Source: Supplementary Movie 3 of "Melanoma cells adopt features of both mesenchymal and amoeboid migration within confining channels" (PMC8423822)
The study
The authors load human melanoma A375-M2 cells into straight microchannels (8 µm high, 8 µm wide, 100 µm long) with all four walls made of PDMS, film them, and test how wall coating and inhibitors affect cell shape and migration.

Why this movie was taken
It shows a cell in a fibronectin-coated (10 µg/mL) channel treated with Dasatinib, a Src family kinase inhibitor that the authors use to interfere with focal adhesions. The movie legend gives 10 µM, but the paper's figure legend gives 0.5 µM. The cell is stained with a far red membrane dye, shown in inverted grey (darker means more dye). There is a single panel, labelled Dasatinib, with the channel running vertically. The printed clock runs from 0 to 300 min over 76 frames, about 4 min apart. There is no scale bar; the channel width is 8 µm by design.

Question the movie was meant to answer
What do the cell's edges look like, and does the cell move along the channel and how, when Src family kinases are inhibited?

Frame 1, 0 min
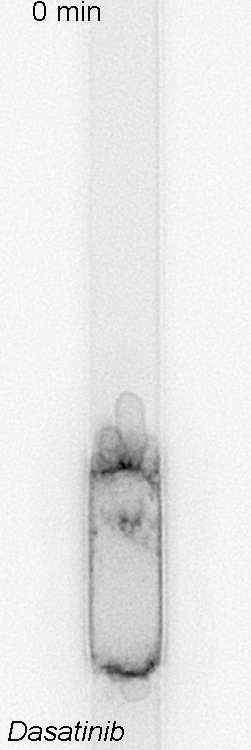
The A375-M2 melanoma cell is plugging its channel and blebbing from both free ends, so at this moment it has no flat, spread leading edge. Its body, roughly 23 µm long, presses against the side walls, where the membrane dye traces two straight edges. From one end it has pushed out a rounded, thin-rimmed bleb about 8 µm long beside a shorter one, and from the other only a small, faint bleb.

In other cells, blebs form when actomyosin contraction pressurises the cytoplasm and the membrane detaches from its cortex or the cortex breaks; a new cortex then assembles under the bleb and usually pulls it back. The dense dye at the bleb bases probably marks folded, piled-up membrane, perhaps left by earlier blebs, since this dye does not report actin. The spots inside the body are probably internalised membrane.

On fibronectin, integrins normally engage the coating, and Src family kinases help focal adhesions signal and turn over and promote Rac-driven lamellipodia. Dasatinib should weaken that route, though it also hits other kinases such as Abl. The test is whether the cell can still advance, by blebbing and wall friction. The larger blebs suggest a polarity, but one frame cannot show movement.

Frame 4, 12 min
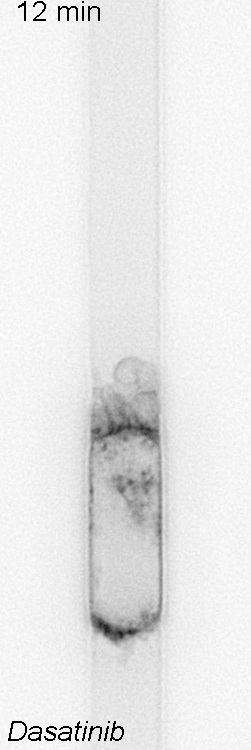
The cell is advancing with Src family kinases inhibited, and it leads with the end that carries the larger blebs, which supports the polarity suspected earlier. Both ends of the body shift about 4 µm in 12 min, roughly 0.35 µm/min, and body length barely changes, so the rear keeps pace instead of being stretched out and snapping forward. The internal membrane cluster travels along too.

The leading end still makes no flat lamellipodium. Its blebs are remodelled from frame to frame: a narrow one gives way to a broad one nearly spanning the channel, then to narrow or small rounded ones. Individual blebs probably turn over faster than the 4-min sampling. The dense membrane at their base advances with the body, while rear blebs stay small and fade.

Contractile cortex flowing rearward against wall friction could drive this, with blebs making room ahead. The dye cannot show that flow, and a pressure difference along the channel could also push a plugging cell.

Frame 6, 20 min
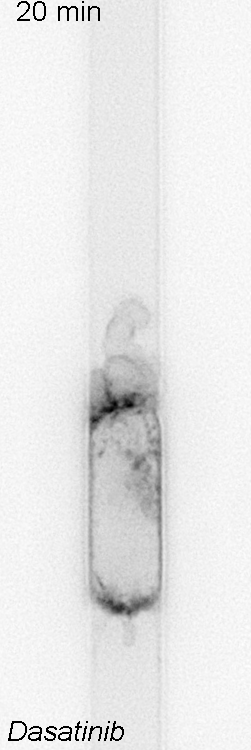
The cell keeps advancing at the same pace, about 3 µm in 8 min with body length conserved, while its front blebs change drastically. By 16 min the leading end has inflated a thin, tubular bleb reaching well over 10 µm ahead of the body and bending against a side wall. At 20 min only a shorter, curled protrusion remains, with a fresh rounded bleb at its base. It may be the same bleb shrinking or a replacement.

The body neither surges into the long bleb nor stalls when its reach shortens, so that bleb probably does not anchor and pull the cell. This favours force generated along the body's wall contacts, though it does not rule out a pressure difference.

The rear stays compact and rounded, its dense membrane cap moving up with the body. It puts out one thin process about 3 µm long, either a small bleb or a membrane remnant. The internal membrane cluster moves forward too, and closer to one side wall.

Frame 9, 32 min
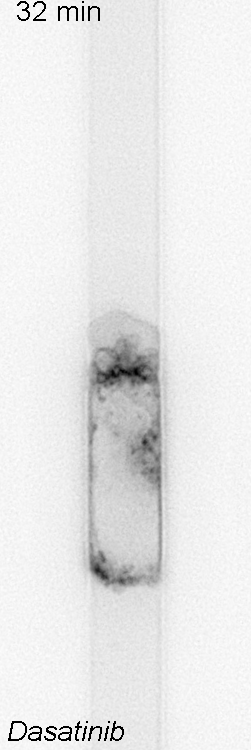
The cell keeps crawling with Src family kinases inhibited, averaging about 0.3 µm/min, but its two ends do not move in step. The front advances about 2 µm in the first 4 min while the rear barely moves; then the front slows and the rear closes the gap, restoring nearly the original body length. This qualifies the earlier "rear keeps pace": it can lag for a few minutes. Such slight stretching and shortening suggests the cell's own contraction and wall friction are at work, though a pressure difference remains possible.

At the front, the curled protrusion gives way by 24 min to a faint tube reaching about 9 µm along one wall, and by 28 min to a row of narrow blebs filling the channel's width. By 32 min a faint, smooth-rimmed bulge spans the channel, reaching about 7 µm beyond the dense band, with small rounded profiles at its base. It is probably one broad bleb, the profiles being older blebs collapsing into folds. A single frame cannot fully exclude a lamellipodium. The rear loses its thin process and retracts smoothly, so blebbing remains polarised.

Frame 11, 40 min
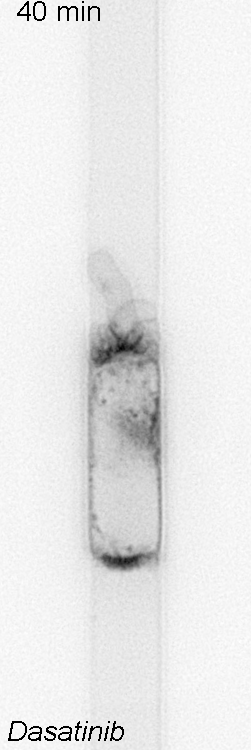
The cell keeps crawling at its earlier pace while its leading end rebuilds its blebs, so inhibiting Src family kinases has abolished neither. The dense front membrane advances about 3 µm in 8 min and the rear about 2 µm, lengthening the body slightly, as in the earlier front-first episode.

The broad front bulge is gone within 4 min, replaced by two rounded lobes with a cleft between them. That supports a bleb over a lamellipodium. By 40 min a tubular bleb reaches about 11 µm beyond the dense band and leans on one wall, beside a rounder bleb near the other. Dark folds fan from the band into their bases, consistent with bleb membrane inflating from, and collapsing into, a folded reserve.

The rear stays bleb-free as its dye gathers from one corner into a compact central cap, perhaps because rearward cortical flow or retraction concentrates folded membrane there. The internal membrane cluster moves forward with the body but becomes more diffuse.

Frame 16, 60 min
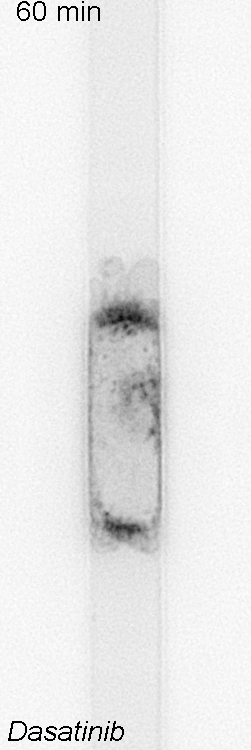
The cell keeps moving in the same direction but more slowly, about 0.2 µm/min, and in steps. The front membrane band advances about 2 µm by 48 min, hardly moves until 56 min, then gains about another 1 µm by 60 min. The rear cap follows a similar rhythm, so body length is nearly conserved. Contraction and wall grip may fluctuate together, although a varying pressure difference could also produce pauses.

The front keeps replacing its blebs: a tapered one, a broad one nearly spanning the channel, then a long, narrow-necked one and finally a row of short ones. The long bleb reaches about 10 µm while the band is stalled, again arguing against blebs pulling the body along. No flat lamellipodium appears.

The rear blebs again: a small lobe at 56 min and pale lobes flanking the dense cap at 60 min. Polarity is therefore a bias rather than exclusive, probably because pressure or weak cortical attachment also affects the rear.

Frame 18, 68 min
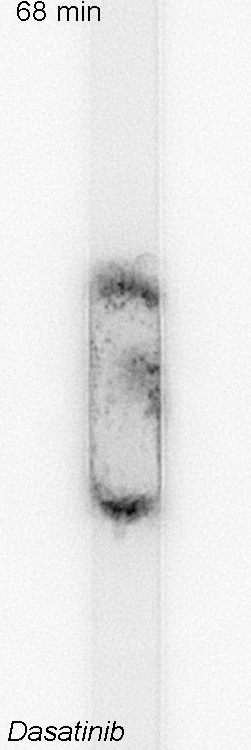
The cell comes out of its slow spell and speeds up again. The front membrane band advances about 3.5 µm in 8 min and the rear cap about 2.3 µm, with most of this in the last 4 min. The body lengthens by roughly 1 µm, another front-first step, and the internal membrane cluster moves with it.

At 64 min the front sends a faint, tapered bleb about 10 µm beyond the band along one wall. By 68 min only short, rounded blebs remain, and their tips reach hardly farther than at 60 min, so the body has mostly advanced into space its blebs already occupied. Because the fastest step coincides with the long bleb's loss, that bleb might have contributed; this slightly weakens the earlier argument against pulling, though 4-min sampling cannot order the two.

At 64 min a smooth arc separates the body from the dense folds ahead of it, probably the cortex beneath the blebs. The rear lobes shrink to one small nub as dye gathers in the cap, so the bias toward front blebbing strengthens again.

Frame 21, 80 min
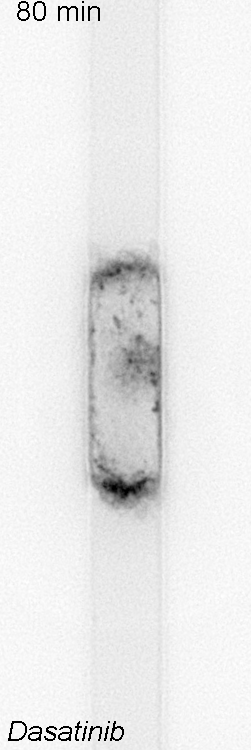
The cell keeps advancing without a long bleb at its front, so a far-reaching bleb is not needed for movement; this restores much of the case against bleb pulling. The front membrane band and the rear cap each move about 2 µm in 12 min, roughly 0.2 µm/min, with body length conserved. The pace has dropped again and remains stepwise: the front nearly stalls between 72 and 76 min, then moves on, while the rear makes its largest step, about 1 µm, by 80 min.

The front makes only short, rounded blebs a few micrometres long, and its band thins into an arc, perhaps as folded membrane is flattened or redistributed.

At the rear, the smooth-edged body curves away from the channel corners and dotted, folded membrane fills the space behind it. This probably marks cortex rounding up and leaving slack membrane outside. A small corner bleb and later a speckled remnant come and go before the cap compacts. The internal cluster moves forward with the body.

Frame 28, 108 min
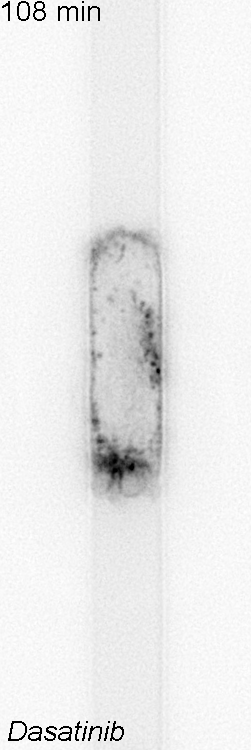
The cell reverses its bleb polarity but not its direction, so bleb size does not determine which way it moves; this corrects the earlier link between larger blebs and the leading end. After a short bleb burst at 84 min, the front settles into a smooth, rounded cap. The rear meanwhile inflates a bleb about 7 µm long by 88 min, then shorter lobes, another tapered bleb at 100 min and a cluster of rounded ones by 108 min, with dense folds radiating into their bases.

The body still advances, but slowly: the front gains about 3.5 µm and the rear about 2.5 µm in 28 min. Both ends stall until 92 min; the front then steps forward about 1.2 µm while the rear gains only about 0.4 µm, both creep, and after 104 min both move about 1 µm. Wall friction coupled to cortical flow remains plausible, as does a pressure difference. Weaker cortex attachment at the rear could explain its blebs.

The internal cluster spreads along one side wall beside a dye-poor oval, possibly the nucleus displacing it.

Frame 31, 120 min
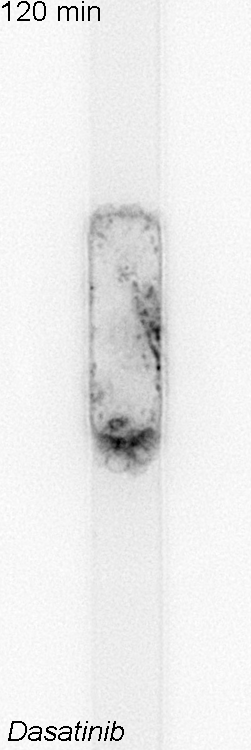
The cell speeds up again while its rear blebs dwindle and its front starts to bleb weakly, so the reversed bleb polarity is fading. The front band and rear cap each advance about 2.5 µm in 12 min, with over 1 µm of this in the last 4 min. Both ends take that step together and body length is nearly conserved.

The front flattens from a dome into the channel corners and lines its edge with blebs about 1 µm high, too small to suggest they pull the cell. Its scalloped edge still shows no lamellipodium.

The rear extends a finger-like bleb about 6 µm beyond its cap at 112 min, then makes broader lobes with dense folds between them, and finally short, rounded ones. The cap tightens into a band as they shorten, probably as membrane is drawn back into folds.

At 120 min a dye-rimmed ring about 2 µm wide lies just inside the cap. It could be internalised membrane, such as a large endocytic vesicle, or a fold seen end-on.

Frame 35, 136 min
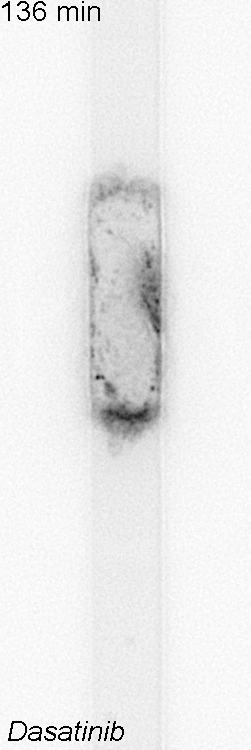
The cell starts to swing back toward its original bleb polarity while crawling on in the same direction. The front band and rear cap each advance nearly 3 µm in 16 min, just under 0.2 µm/min, with body length conserved. Both barely move until 124 min, step forward about 1.3 µm together by 128 min, pause until 132 min, then step again, the front by about 1.4 µm and the rear by slightly less. The first step comes before the front's new blebs enlarge: its edge is still low at 128 min, with rounded blebs about 2 µm high only by 132 and 136 min. This again argues against blebs pulling the cell, but leaves wall friction and a pressure difference open.

Rear blebs shrink to a fuzzy fringe and one small nub as the cap compacts, consistent with bleb membrane folding back into it. That nub still reaches as far as the front's blebs, so polarity is shifting rather than settled.

The ring inside the cap gives way by 124 min to several spots and smaller ring-like profiles, which then scatter and thin out. They are probably internalised membrane, perhaps endocytosed from the folded cap, although folds shifting in and out of focus could look similar.

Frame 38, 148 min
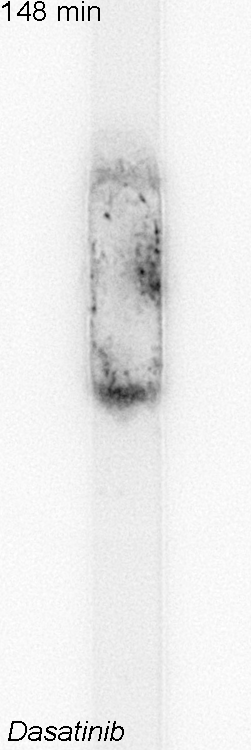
The cell keeps crawling at about 0.2 µm/min with its original bleb polarity now firmly back, so the reversal seen at 108 min was temporary. The rear cap advances about 2.4 µm in 12 min and the front band slightly less, so the body keeps its length or shortens marginally. Both ends step forward by 140 min and slow until 144 min, the front almost to a halt, then speed up again, as if wall grip and contraction fluctuate together, though varying pressure could do the same.

The front inflates a broad, smooth-rimmed bleb about 4 µm high, replaces it with shorter lobes, then makes a faint, blunt bulge spanning the channel and reaching about 5 µm. Folds at its base and the rapid replacement again favour blebs over a lamellipodium.

The rear loses its nub and keeps only a fuzzy fringe. Its cap skews toward one corner, then evens out into a band, while spots and short streaks reappear just inside, so their earlier thinning was not lasting. Repeated membrane uptake from the folded cap is plausible, but so are folds moving through focus.

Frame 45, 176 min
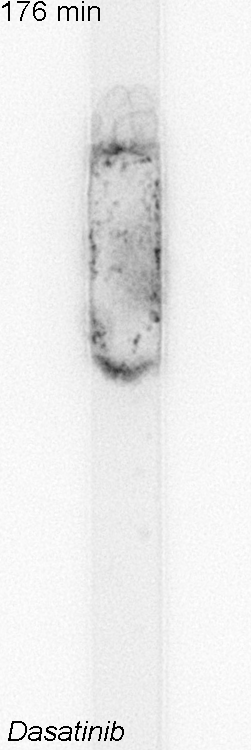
The cell slows to about 0.1 µm/min, advancing inchworm-fashion with front and rear moving in alternation. By 156 min the front band has gained nearly 2 µm and the rear under 1 µm, stretching the body by about 1 µm. The front then stalls until 168 min while the rear closes most of the gap, and both ends creep afterwards. This suggests that active contraction draws the rear up, although uneven wall drag under a pressure difference could also separate the ends.

The stalled front still sends a faint tapered bleb about 10 µm along one wall at 160 min, so again reach does not mean pull. Rounded and narrow-necked blebs follow, with another faint tube of similar reach at 172 min, then a cluster of thin-rimmed blebs about 7 µm high, with no lamellipodium.

The bleb-free rear rounds away from the channel corners and its cap narrows to a paler crescent while the front band darkens, until the two ends hold about equal dye. Folded membrane may be shifting between them. Just inside the rear, a spot trails a thin tail at 172 min, possibly a membrane tubule from internalised material. The internal cluster disperses into a haze.

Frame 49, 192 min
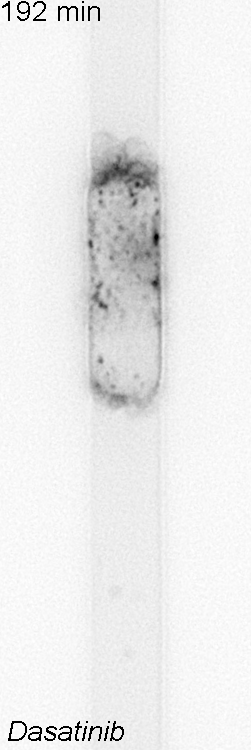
The cell reverses and backs up along the channel, the first clear loss of ground in the movie. The former rear moves first, about 1.8 µm by 180 min, briefly lengthening the body. The blebbing end follows mainly from 180 to 188 min, and both ends nearly stop by 192 min, after retreats of about 3.4 and 2.7 µm. Uniform stage drift cannot explain the ends moving out of step, though it could contribute.

Bleb polarity does not reverse with direction: the now-trailing end still makes a narrow-necked bleb, a wall-hugging tube about 9 µm long, then short lobes. This again separates bleb size from travel. The new leading end thins its dense cap into a smooth arc without a lamellipodium, while folded membrane thickens at the trailing blebbing end. Reversed cortical flow could redistribute membrane this way, but a changed pressure difference could also drive the retreat. The internal membrane haze does not follow the body and ends nearer the blebbing end.

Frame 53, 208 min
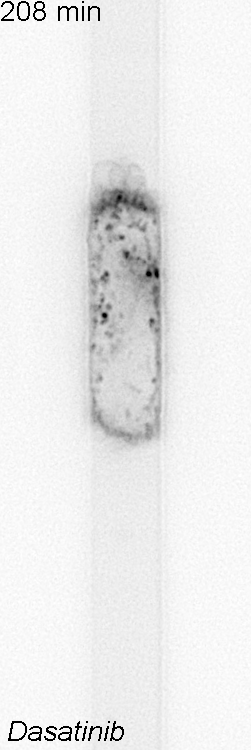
The cell keeps backing up, still led by its bleb-poor end, so the reversal was not a brief recoil. It barely moves until 196 min, starts slowly, then takes its largest step between 200 and 204 min, about 2 µm or slightly more at both ends, before slowing again. Over 16 min the leading end gains nearly 4 µm and the trailing band about 3 µm, lengthening the body slightly. Such a coordinated burst fits fluctuating contraction and wall grip, but a pressure change or stage shift would also move both ends together.

The trailing end keeps replacing rounded and tapered blebs reaching about 5 to 7 µm. The leading end bears a thin, slightly uneven membrane arc and no lamellipodium, which again separates large blebs from travel direction.

Several internal spots move with the body during the burst, while the haze breaks into discrete, denser puncta, perhaps endocytic vesicles clustering or fusing. The dye-poor region toward the leading end is probably the nucleus, although this dye cannot confirm it.

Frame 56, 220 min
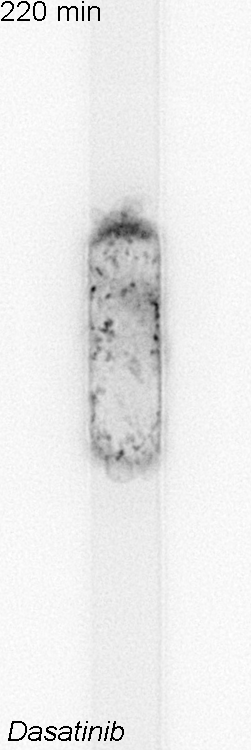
The cell keeps backing up, and its bleb polarity now begins to follow its direction. The trailing band and leading cap each move about 3 µm in 12 min, roughly 0.25 µm/min and without a stall, so body length is conserved. Contraction drawing up the trailing end in step with the leading one would fit this, though a steady pressure difference would too.

The leading membrane arc breaks into dots and folds by 212 min, then puts out a small lobe at 216 min and a rounded bleb about 2 µm high by 220 min. These blebs enlarge some 40 min after the reversal began, so they are unlikely to have started it. There is still no lamellipodium.

The trailing end replaces its blebs with one thin-rimmed bleb, which broadens and then gives way to low remnants. Its band thickens into a dome drawn away from the channel corners, probably as bleb membrane folds back during cortical contraction. The internal puncta rearrange but broadly travel with the body.

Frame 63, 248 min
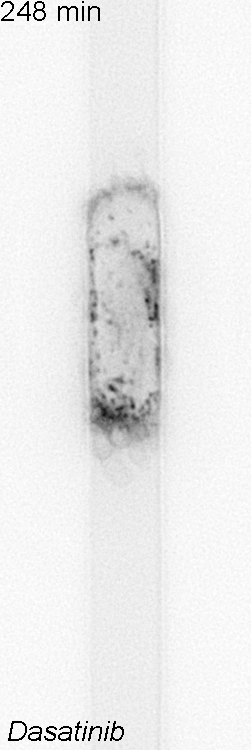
The cell reverses again and resumes its original direction. Its retreat fades first: until 232 min the trailing cap still closes up about 1 µm while the other end barely moves, shortening the body by 1–2 µm. The blebless end then turns first, gaining just over 2 µm by 240 min while the other end moves only about 0.5 µm. By 248 min the new front has gained about 5 µm, roughly 0.3 µm/min, and the new rear just over 3 µm, so the body regains its length. This front-first start suggests that the cell's own stretching and contraction take part, though a changed pressure difference could also begin the reversal.

Just before turning, the end that had been leading inflates a curled bleb about 10 µm long, then a broad one. The cell moves away from these, so the 220 min idea that bleb polarity was coming to follow direction does not hold. That end keeps blebbing as the rear, while the new front shows only wisps and no lamellipodium.

Dense membrane again thins at the new front and gathers at the new rear, as in the first reversal, which fits cortical flow switching direction. Puncta clear from the front and line a dye-poor oval, probably the nucleus.

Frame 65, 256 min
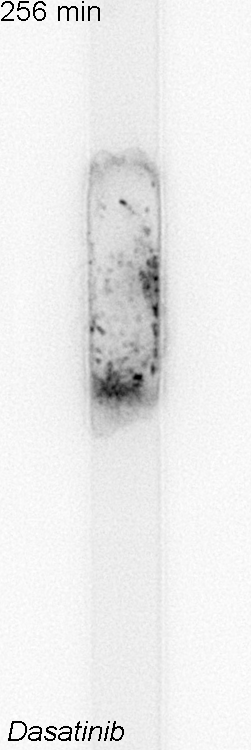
The cell keeps travelling in its original direction at about 0.4 µm/min, slightly faster than before, with its ends moving in turn. The front advances about 1.7 µm by 252 min while the rear cap gains about 1 µm; the front then adds about 1.4 µm as the rear closes up by about 2 µm, restoring body length. This repeats the earlier front-first steps and fits contraction drawing up the rear, though uneven wall drag under a pressure difference could do the same.

The front is a smooth dome until 252 min and only then raises low blebs about 1 µm high, so they did not start this advance. The rear extends a tubular bleb about 7 µm long beside a broad lobe. By 256 min these give way to a faint, slanted skirt without bleb rims, longest along one wall. It is probably collapsing bleb membrane, although a retraction tail or thin sheet is possible.

Dense folds gather into a radiating cap, and an elongated spot near the front may be a membrane tubule.

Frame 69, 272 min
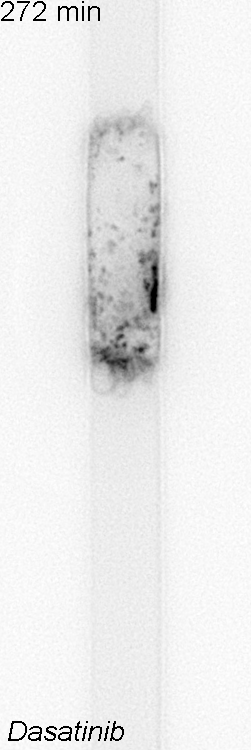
The cell keeps advancing at nearly 0.3 µm/min and again stretches front-first. Its front gains nearly 2 µm by 260 min while the rear cap moves under 1 µm. Both ends then slow together to roughly 0.6 µm by 264 min, and afterwards step forward about 1 µm every 4 min, leaving the body roughly 1 µm longer. Rear contraction has not yet caught up, though uneven wall drag would look similar.

Large blebs remain at the trailing end. The slanted skirt is replaced within 4 min by rounded, thin-rimmed blebs, supporting collapsing bleb membrane over a retraction tail. A blunt bleb about 5 µm long at 268 min gives way to a small corner bleb. The front makes only low, uneven blebs and wisps, with no lamellipodium.

Puncta along one side wall condense into a dense rod about 5 µm long, hooked inward at 268 min: probably clustered endosomes, or a membrane fold. This region lags as the cell advances until 268 min, then moves forward with it. Rearward cortical flow or wall drag could explain the lag.

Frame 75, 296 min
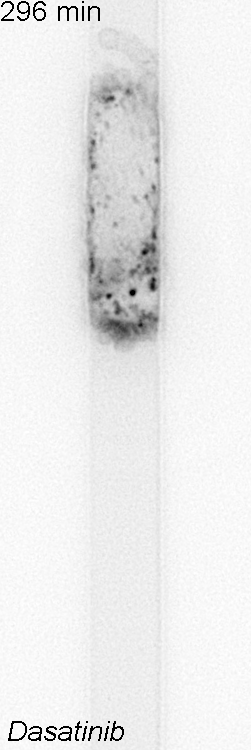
The cell keeps advancing in its original direction with Src family kinases inhibited, but slows to just under 0.2 µm/min as large blebs return to its front. Both ends gain roughly 4 µm in 24 min. They creep until 280 min and step forward together by 284 min; the front then slows and stops by 296 min while the rear closes up by about another 1 µm from 288 min, so body length changes little overall. Rear contraction fits this, though uneven wall drag under a pressure difference still could.

The rear's blebs and tapered corner skirt shrink to a fringe around a compact cap, probably as membrane folds back. The front makes only short blebs until 292 min, then by 296 min a curled, narrow-necked bleb reaching about 6 µm. It follows the advance, so it did not drive it.

The dense rod beads by 276 min and disperses into separate puncta, favouring clustered endosomes over a fold. By 288–292 min, puncta outline the rounded rear side of a dye-poor region, probably the nucleus.

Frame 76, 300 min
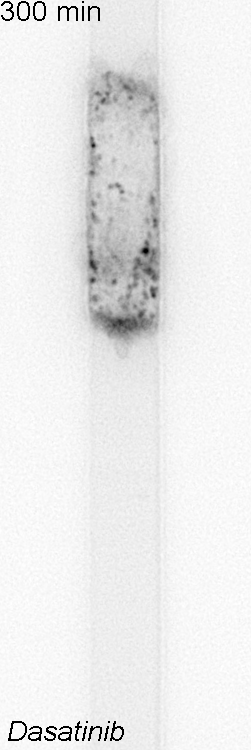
The cell ends the movie still creeping in its original direction with Src family kinases inhibited: both dense ends advance roughly 0.3 to 0.6 µm in 4 min, so body length barely changes. The curled front bleb is lost within this interval, leaving only faint, low blebs about 2 µm high, while the front band becomes more even. The bleb's loss neither stalls nor visibly reverses the cell, again arguing against it as an anchor. The rear cap compacts and puts out one small central bleb, but neither end has a lamellipodium.

The puncta rearrange, with a small arc of them appearing mid-body, probably endosomes moving through the cytoplasm or the focal plane.

The body now spans about 27 µm between its dense ends against roughly 23 µm at the start, so "length conserved" holds for short intervals but not the whole movie. Overall, the cell blebs and migrates both ways without a flat leading edge. Cortical contraction with wall friction remains plausible, but this dye cannot exclude pressure differences.

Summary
The melanoma cell fills its fibronectin-coated channel, presses on the side walls and blebs from its free ends. In other cells, contractile cortex pressurises the cytoplasm to inflate blebs, and cortical flow against wall friction can propel a confined cell (PMC12019219). Neither force nor actin is visible here. The cell advances at about 0.3 µm/min on average until about 60 min, with large, rapidly replaced blebs at its front, then more slowly and in steps. Large blebbing switches to the rear around 88–112 min and returns to the front between 136 and 148 min, with no change in direction. Progress slows by 176 min. The cell then backs up about 10 µm until roughly 220–232 min, turns front-first by 236–240 min, and is still creeping in its original direction at 300 min. Its net advance is about 40 µm. The two ends often step in turn, and the body lengthens from roughly 23 to 27 µm. Internal dye spreads from one cluster into many puncta.

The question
With Src family kinases inhibited, the cell's edges are rounded and blebbing, or smooth and scalloped, with no convincing lamellipodium. The frames at 0, 60 and 136 min show this, and a skirt at 256 min is replaced by blebs within 4 min. The cell does move along the channel, as 0, 60 and 300 min show. The 176 and 220 min frames, with those between, show that it can reverse. The movie answers the edge and movement questions clearly for this cell, but how it moves only partly. Blebs are unlikely to pull it, because movement continues without long ones. Contraction with wall friction is plausible, but a pressure difference is not excluded.

Blebbing alone cannot be credited to Dasatinib. Of the paper's two untreated fibronectin cells with labelled paxillin, one leads with a pointed, paxillin-marked tip, but the other blebs at both ends and makes almost no net progress in over 3 h. On BSA, a cell with rounded, blebbing ends advances at about 0.2 µm/min, much as here. These are single cells, and the dose is uncertain. In other work, Dasatinib detached A375 cells from fibronectin-coated glass and made them bleb, while leader-bleb migration under tight confinement largely persisted (PMC5906457).

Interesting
First, bleb polarity and travel direction separate: the rear carries the larger blebs at 88–112 min while the cell advances, and large front blebs persist early in the retreat. Cortex attachment may set bleb sites while flow sets direction. I am confident of the separation, less so of the cause. Imaging myosin, actin and ezrin together would test it.

Second, the cell reverses twice, without an obvious obstacle, and each time the new leading end moves first. Its contractile polarity may be unstable, or channel pressure may vary; in other tightly confined cells, fluid forces can trigger reversal (PMC11495937). Confidence in the cause is low. Tracer beads, controlled inlet pressure and local myosin photoinhibition would separate these.

Third, dense membrane shifts between end caps while puncta multiply and the body lengthens. The front cap is denser early on, but from about 70 min the denser cap lies at the trailing end in every phase, and the two even out by 176 min, just before the first reversal. The caps may store folded bleb membrane, with endocytosis removing some. Confidence is moderate for folding and low for uptake from the caps, since membrane dyes are internalised anyway. Electron microscopy, a pulse of a second dye and dynamin inhibition would test this, with untreated cells as controls.

